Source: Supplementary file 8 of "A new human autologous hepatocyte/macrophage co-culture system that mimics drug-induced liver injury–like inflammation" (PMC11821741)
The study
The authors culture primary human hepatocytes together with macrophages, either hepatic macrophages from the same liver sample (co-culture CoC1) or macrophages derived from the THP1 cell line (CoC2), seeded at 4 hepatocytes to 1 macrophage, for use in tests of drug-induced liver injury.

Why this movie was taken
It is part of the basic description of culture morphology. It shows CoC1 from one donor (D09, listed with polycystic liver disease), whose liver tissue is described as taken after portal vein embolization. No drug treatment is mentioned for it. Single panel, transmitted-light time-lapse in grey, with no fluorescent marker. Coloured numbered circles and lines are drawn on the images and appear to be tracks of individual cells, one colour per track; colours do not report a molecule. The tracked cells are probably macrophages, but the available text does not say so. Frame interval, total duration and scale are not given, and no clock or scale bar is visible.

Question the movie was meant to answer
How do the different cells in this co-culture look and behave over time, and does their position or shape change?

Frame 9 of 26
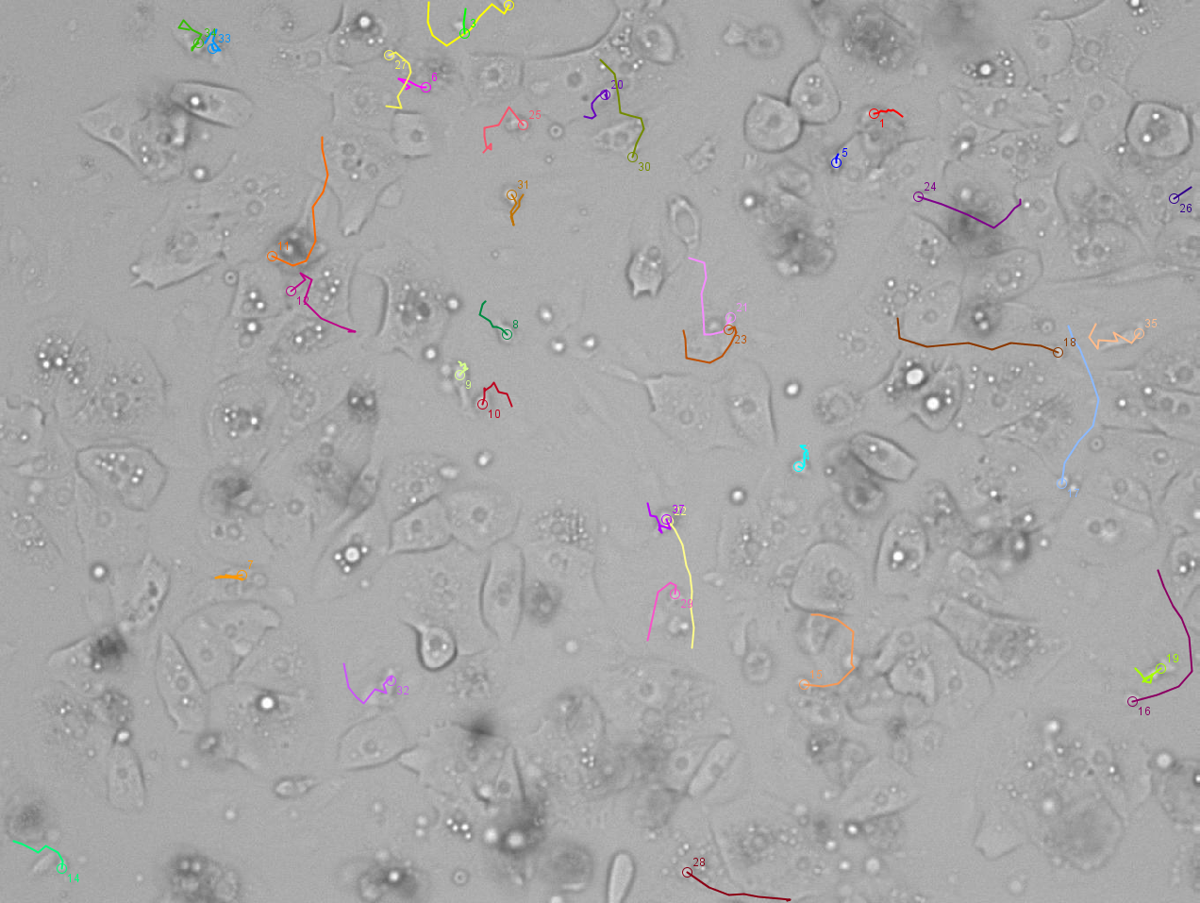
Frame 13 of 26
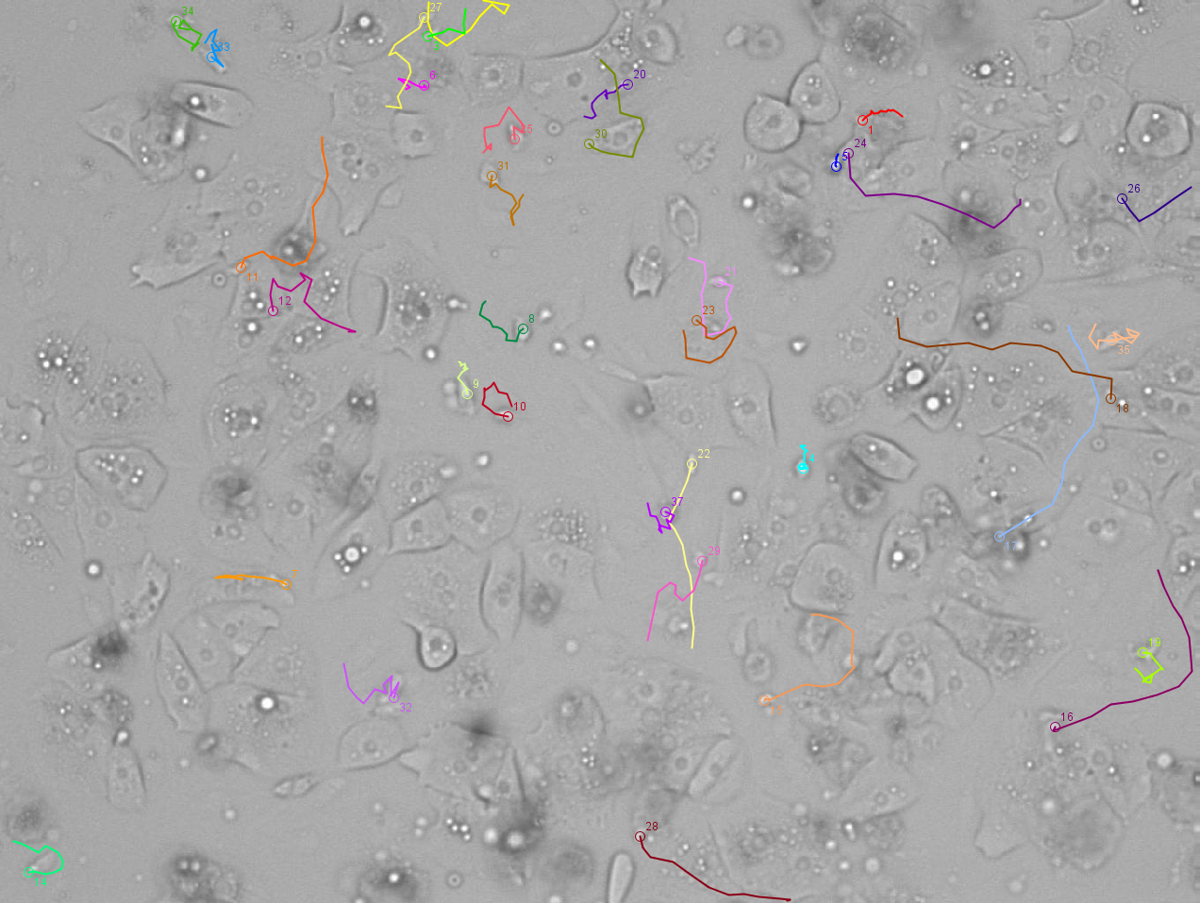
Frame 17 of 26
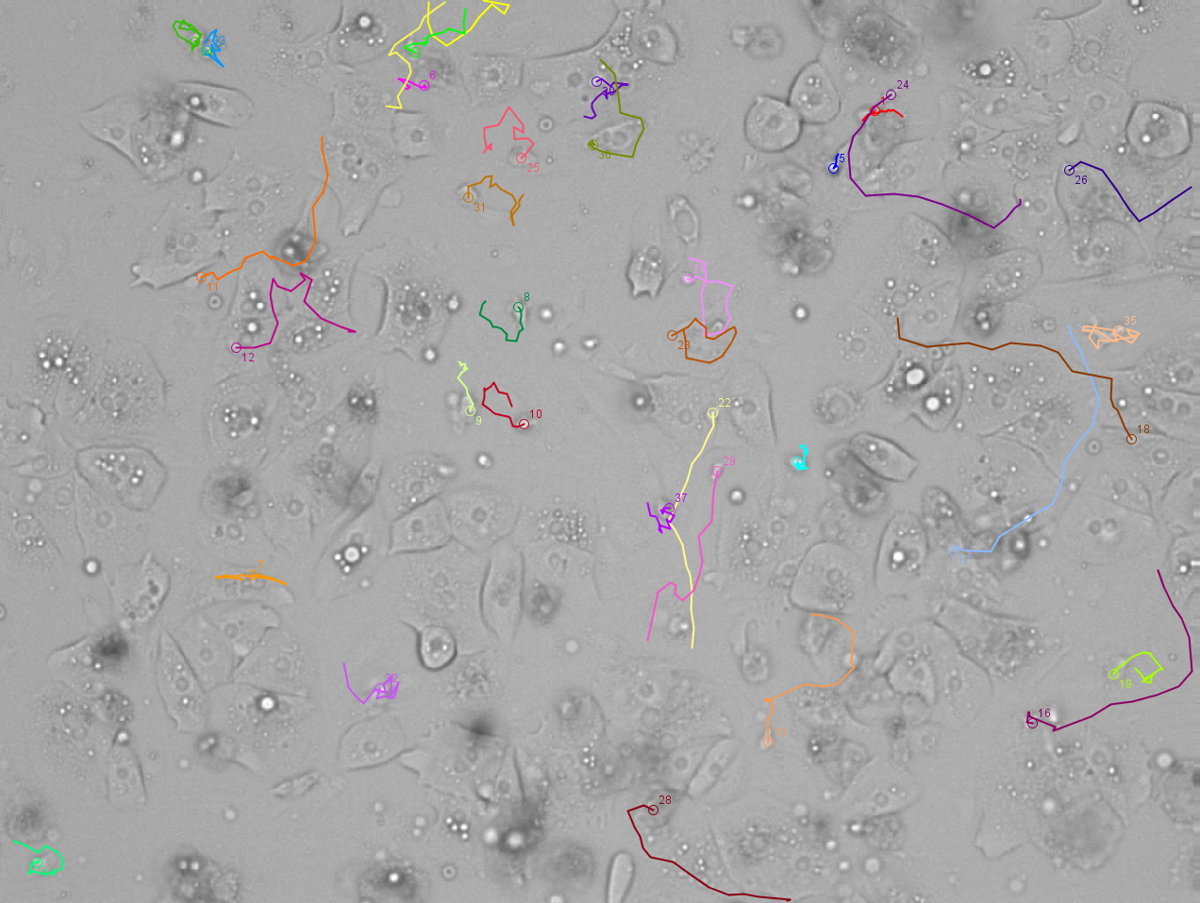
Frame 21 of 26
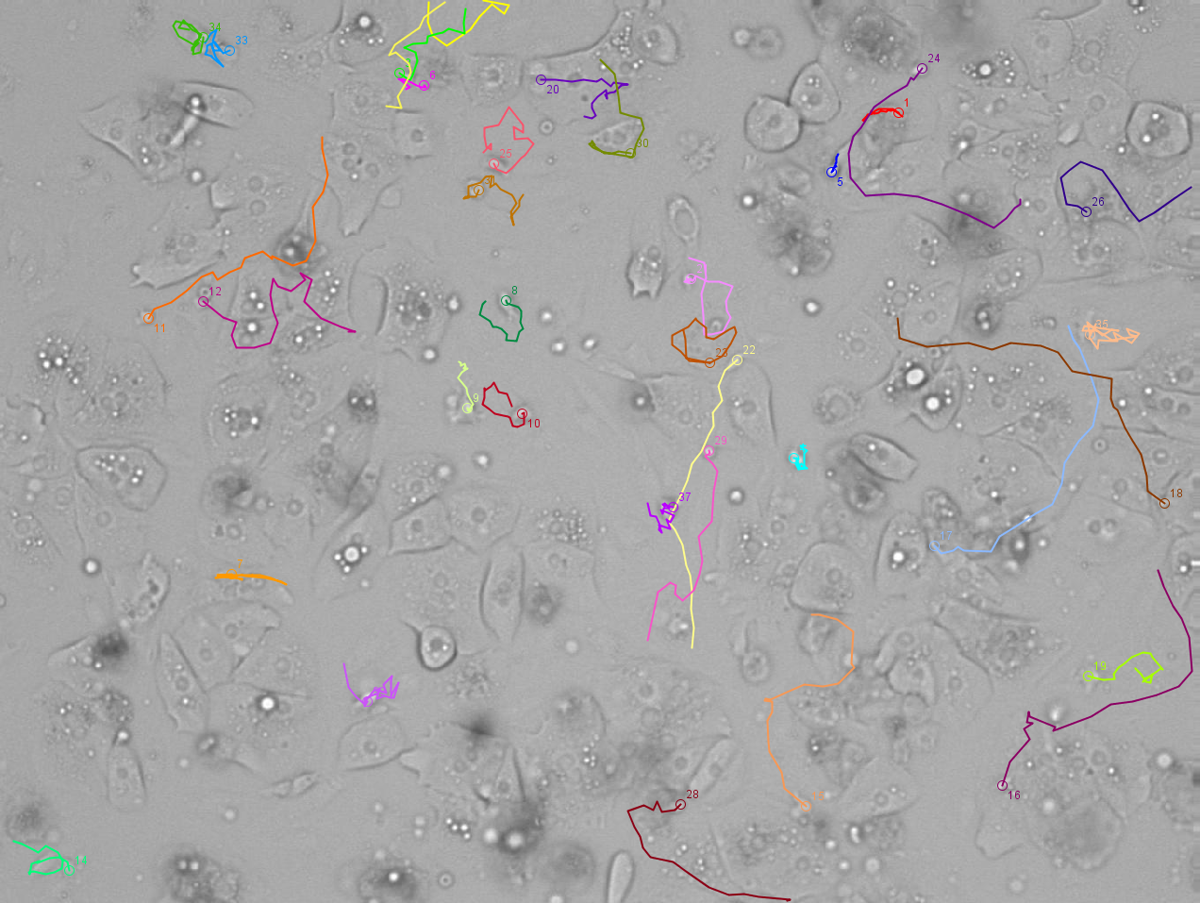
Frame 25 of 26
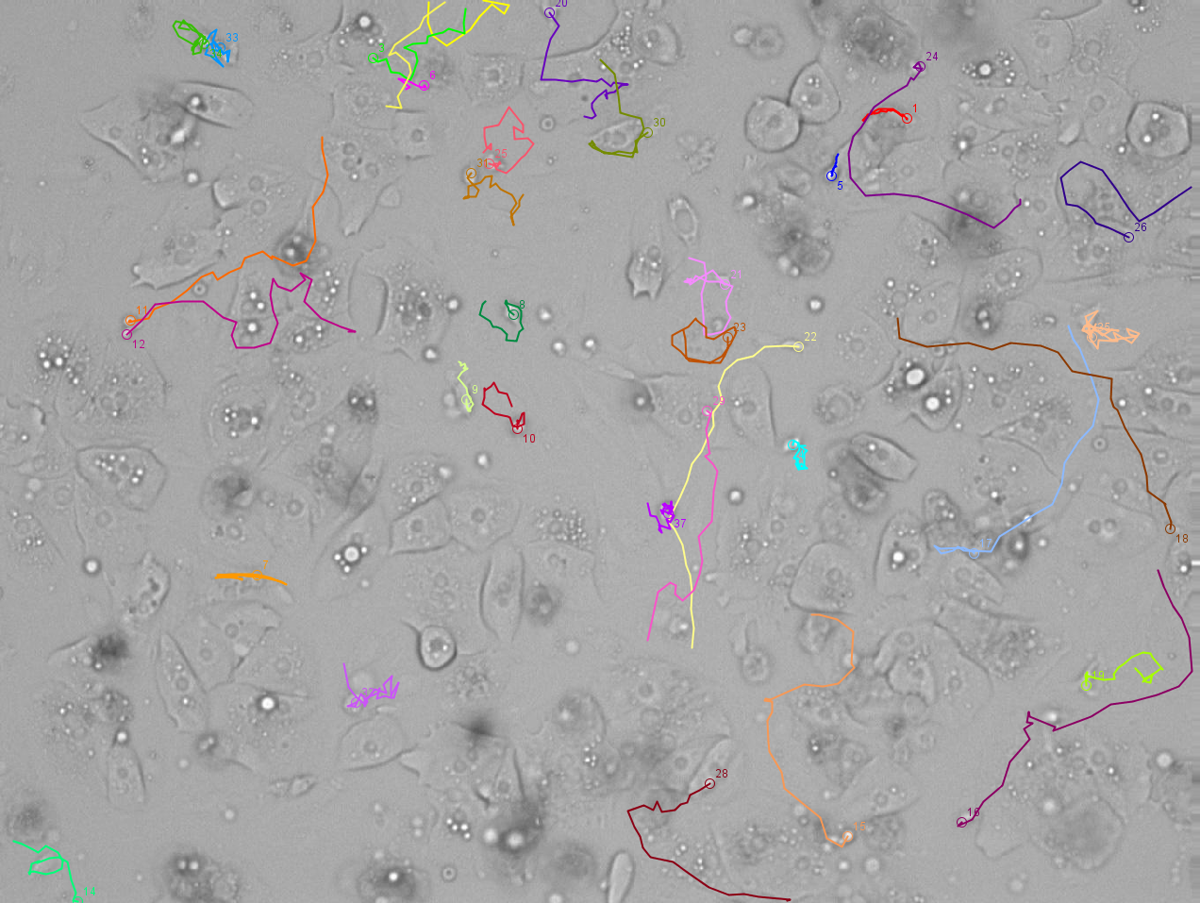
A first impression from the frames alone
A small cell moves together with pale bodies while a nearby bright body stays. Seen, as recorded in the notes: the bodies share the cell's displacement and stop when it stops. Inference: bound or internalised debris, or the cell's own vacuoles or blebs. It is the best candidate for debris handling here, because 11 and 17 touch dark bodies and leave them. The choice between targets could depend on exposed eat-me signals.

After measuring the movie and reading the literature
A small liver-culture cell moves with a round body
In a human liver-cell culture, one small crawling cell (a single event) moves off with a pale round body at its side and stops with it, while a bright body nearby stays; whether the passenger is stuck to the cell, inside it or part of it cannot be told.

The tests that would say what the passenger is (membrane label, confocal stack, death marker, washout) cannot be run on this movie. What follows is one event in one cell.

Cell 9 is a small tracked cell in a gap between hepatocytes. In frame 1 two smooth pale discs sit at its left side, with a bright body further left. For eight frames the cell stretches past the discs; then it crawls down the field and the upper disc goes with it. Between frames 8 and 17 the disc moves 31.8 px down and the authors' circle on the cell 38 px; both then stay almost still until frame 23. Drift is 0.2 px or less. In a census of bright spots over frames 8-17, 307 of 323 well-matched spots moved 2 px or less and 2 moved more than 10 px: this disc and one lone bright body. The bright neighbour stays within 1-2 px.

Several results limit the claim. The lone body moved 11 px with no tracked cell beside it, so movement alone does not prove carrying. In frames 23-26 the circle goes back 14 px and the disc only 3 px, so the link is not rigid. The lower disc matches poorly (28 px, match 0.58) and blends into the cell. A dark gap lies between upper disc and cell in 24 of 26 frames, but the disc's free side is also dark-rimmed in all 26, so the gap may be an optical halo.

The likeliest reading is a body attached to the side of a crawling cell (about 50%), with a lobe or vacuole of the cell as main rival (30%). That the cell is a macrophage is inferred. A choice between targets is not supported: cell 9 is not clearly seen to touch the bright body. Cells 11, 12 and 17 pass other bodies and leave them.

No clear repeat was seen in 0 of 5 other movies, sampled only. The paper's passages mention migration, and phagocytosis only as a suggestion for stationary cells. Figs 1, 2 and 7 and all supplement legends show no such event; the Fig. S3 images could not be opened.

Cells that bind and gather dead material are well known; the nearest paper opened shows astrocytes gathering attached corpses, and microglia travel with debris. Only the setting is new here.

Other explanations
1. A is a lobe, bleb or vacuole of cell 9 itself, 30%. For: next to the cell from frame 1; B blends into the cell; the dark gap may be only a halo. Against: own smooth outline and constant size while the cell changes shape beside it.
2. A already inside cell 9, 12%. For: stays with it 18 frames. Against: lies 12-20 px to the side of the circle; no shrinkage.
3. A is a live small cell bound to or moving with cell 9, or a loose body moving by itself, 7%. For: a lone body elsewhere moves 11 px. Against: A moves in step with the circle and stops with it.
4. Drift or flow of the whole field, 1%. Against: drift 0.2 px or less, 307 of 323 spots still.
Choice between targets through eat-me signals: not supported; cell 9 is never clearly seen to touch the bright body. Only a thin bridge from that body toward A shows in frame 1.

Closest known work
Nearest: PMC3312890 (opened, passages read): cultured astrocytes' processes adhere to dead cells and gather them toward the cell body; many are attached at day 1 and engulfed later. Same: attached corpses are moved by a cell. Differs: non-migrating brain cells, with TUNEL, confocal and EM proof.
PMC6402705 (opened): zebrafish microglia carry labelled debris inside them over long distances.
PMC7262594 (opened): Drosophila macrophages draw debris in with filopods.
PMC4669715 (opened): tethering receptors bind apoptotic cells before uptake; mechanism only.
PMC13511627 (opened): very motile small cells and Kupffer cells in rat liver cultures; the passages seen do not describe towing, and they show that cell 9 need not be a macrophage.
Left as new: only the setting, one unlabelled human liver-culture cell moving with a body.

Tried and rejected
Greedy peak tracker over 989 spots: many identity swaps, replaced. Two-frame matching from frame 9 to 26 (179 of 213 within 2 px): it mistook A for the bright body because A's true shift lay outside the window; replaced by the stepwise census. Dark gap as proof of separateness: rejected because the free side of A has a similar rim. Cell 15 as a repeat: the bright body already moves and changes shape before contact, at frames 18-22. A check gave no output and was redone as a check. Template matches for cells 8, 9 and 10 are partly drawn circles and are not evidence of carried bodies.

